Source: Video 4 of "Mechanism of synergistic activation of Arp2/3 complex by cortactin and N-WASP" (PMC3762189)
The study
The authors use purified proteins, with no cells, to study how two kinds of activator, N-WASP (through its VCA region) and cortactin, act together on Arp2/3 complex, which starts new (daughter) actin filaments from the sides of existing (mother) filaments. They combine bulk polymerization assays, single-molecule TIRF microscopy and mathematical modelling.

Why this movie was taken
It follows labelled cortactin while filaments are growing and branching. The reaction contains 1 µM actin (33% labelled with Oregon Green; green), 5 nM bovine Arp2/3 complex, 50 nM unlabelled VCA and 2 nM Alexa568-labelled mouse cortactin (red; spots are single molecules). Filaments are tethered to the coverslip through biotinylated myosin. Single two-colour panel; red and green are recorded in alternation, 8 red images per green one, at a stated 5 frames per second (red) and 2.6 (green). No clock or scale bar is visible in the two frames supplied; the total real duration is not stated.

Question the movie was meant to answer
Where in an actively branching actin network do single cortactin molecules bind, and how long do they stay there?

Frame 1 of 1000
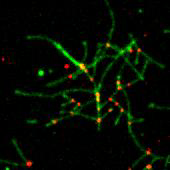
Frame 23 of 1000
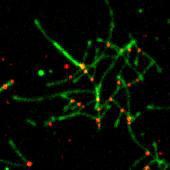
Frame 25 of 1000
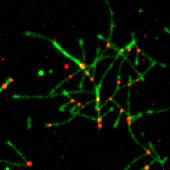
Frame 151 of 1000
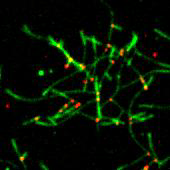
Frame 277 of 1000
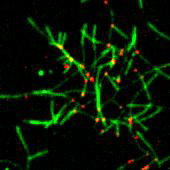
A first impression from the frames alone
The low central junction may have three separate occupancy epochs, not two. The notes treat this site as occupied from about 355 to 885-930 and then again by 959. A spot also appears at what looks like the same fixed position from about frame 1 to 151. It is absent around 200-257 and back by about 343-371. If it is one site, it was emptied and refilled at least twice over the whole movie while filaments there persisted. That would suggest a durable binding site, perhaps Arp2/3 complex in the junction, that outlives individual cortactin molecules. The position match is by eye, and neighbouring junctions or side sites lie close along this filament.

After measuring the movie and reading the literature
One actin filament site relights with cortactin
A spot of the protein cortactin on one actin filament went dark for 158 movie frames and then relit within about 30 nanometres of the same place, but whether a lasting branch-point complex holds that place was not shown.

What fails comes first. Arp2/3 is not labelled in this movie, so no test here can show that the site is an Arp2/3 complex. An indirect test did not help: repeatedly used sites were near automatic branch points in 4 of 16 cases, no more than once-used sites (32 of 111) or random filament pixels (21%), and the flagged site itself was not near one. That detector merges bundles and was not validated. The movie without Arp2/3 is too small to act as a control.

What is seen is sound. On the central filament one red spot is on in frames 1-161, dark to 317, on in 319-343, dark for about ten frames, and on again in 355-887. During the long gap it is detected in 1.4% of frames. After drift correction with 47 other spots, the three positions are 6-28 nm apart. The middle visit is offset by a quarter pixel, so a neighbour 25 nm away is possible. The claimed return near frame 959 is a different place. The long third epoch may be several molecules.

Is this more than chance? For this one site, only moderately: about 0.13 after allowing for choice of site. Across the movie, returns after a truly dark gap followed 8 of 380 ended episodes at 30-100 frames and 9 of 339 beyond 100, against at most 0.5 and 2.1 at places 2-4 pixels away. By site, 24 of 283 were reused and 259 were not. My looser count, 148 returns, was inflated by flicker and crowded spots. Strict returns in the other movies are one or two events each, and none in the control.

The ten-frame gap is as likely blinking as exchange, so refilling 'at least twice' is not established. The 158-frame gap is a plausible exchange: published rates give about 12% for a refill in that time at the stated frame rate. Rebinding to a lasting preferred site is about 50% likely; that the site is a junction is inferred from a faint filament meeting the thick one in averaged images. The paper's own Arp2/3-free kymograph also seems to show a return to one position.

The source paper already says cortactin likely dissociates and rebinds branches many times, as an inference. Its Figs 6-9 do not plot repeat occupancy. Arp2/3 outliving its branch is known from PMC10816697. What is left is one example of a stated prediction.

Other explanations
(1) Blinking or detection loss: about 50% for the 9-11-frame gap (published kon gives about 1% for a new molecule in that time; short-gap return is as strong without Arp2/3); about 8% for the 158-frame gap. The two immobilised-dye traces in Fig. 6-S1B show no evident blink, n=2. 'Emptied and refilled at least twice' is therefore not established.
(2) Preferred place on filament or bundle that is not a junction (lattice defect, two filaments side by side, tether or glass contact): about 25%. Fig. 6B, without Arp2/3, also appears by eye to show cortactin returning at one column of its kymograph after a dark interval, which counts against needing Arp2/3.
(3) Two separate sites within about 30 nm: about 20%, overlapping the others; the 0.22-0.26 px y-offset favours it for the middle episode.
(4) Chance rebinding to the filament side: about 13% for this site after allowing for choice.
(5) Bleaching ends epoch 1 while the molecule stays, and the newcomer binds beside it: about 10%; not testable here. Fig. 6-S1C shows lifetimes independent of laser power.
(6) Drift, splice or focus: drift about 0.5 px, no coincident global jump; rejected. Rivals overlap, so figures do not sum to 1.

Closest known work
PMC3762189 (source, opened): nearest. It predicts repeated rebinding to a branch; the same idea, without site-by-site evidence in the opened figures. PMC10816697 (opened, passages): labelled Arp2/3 stays on the mother filament and regrows branches; durable site shown, but the returning partner is a branch. PMC6057921 (opened, passages): Abp1 stays about 28 s at junctions. PMC10152144 and PMC11102864 (opened, passages): cortactin stabilises branches / its binding structure; no rebinding in the passages read. McGuirk et al. 2024 (cited in PMC11102864) was not found by search and not read. PMC10613254, PMC3762362: seen in search only. Left as new: one illustrated example, plus a count of strict returns (24 of 283 sites), with no new mechanism.

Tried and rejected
Return by 959 as the same site. My earlier reading that long-gap return is Arp2/3-dependent (123 vs 15 against 4 vs 2): withdrawn after size matching and the strict test. Loose return counts as the headline: reduced from 148 pairs to 17 strict returns. Branch-point enrichment: not found. Off-filament blink control: only 20 of 691 episodes off filament, few long. Intensity as molecule count: display near saturated. Timing uncertain: one daughter's growth (about 15 px over frames 229-428, by eye) implies about 3.5 fps rather than 5. Near-simultaneous loss at 883-887 of this spot and one at (97, 120): n=1, not pursued.

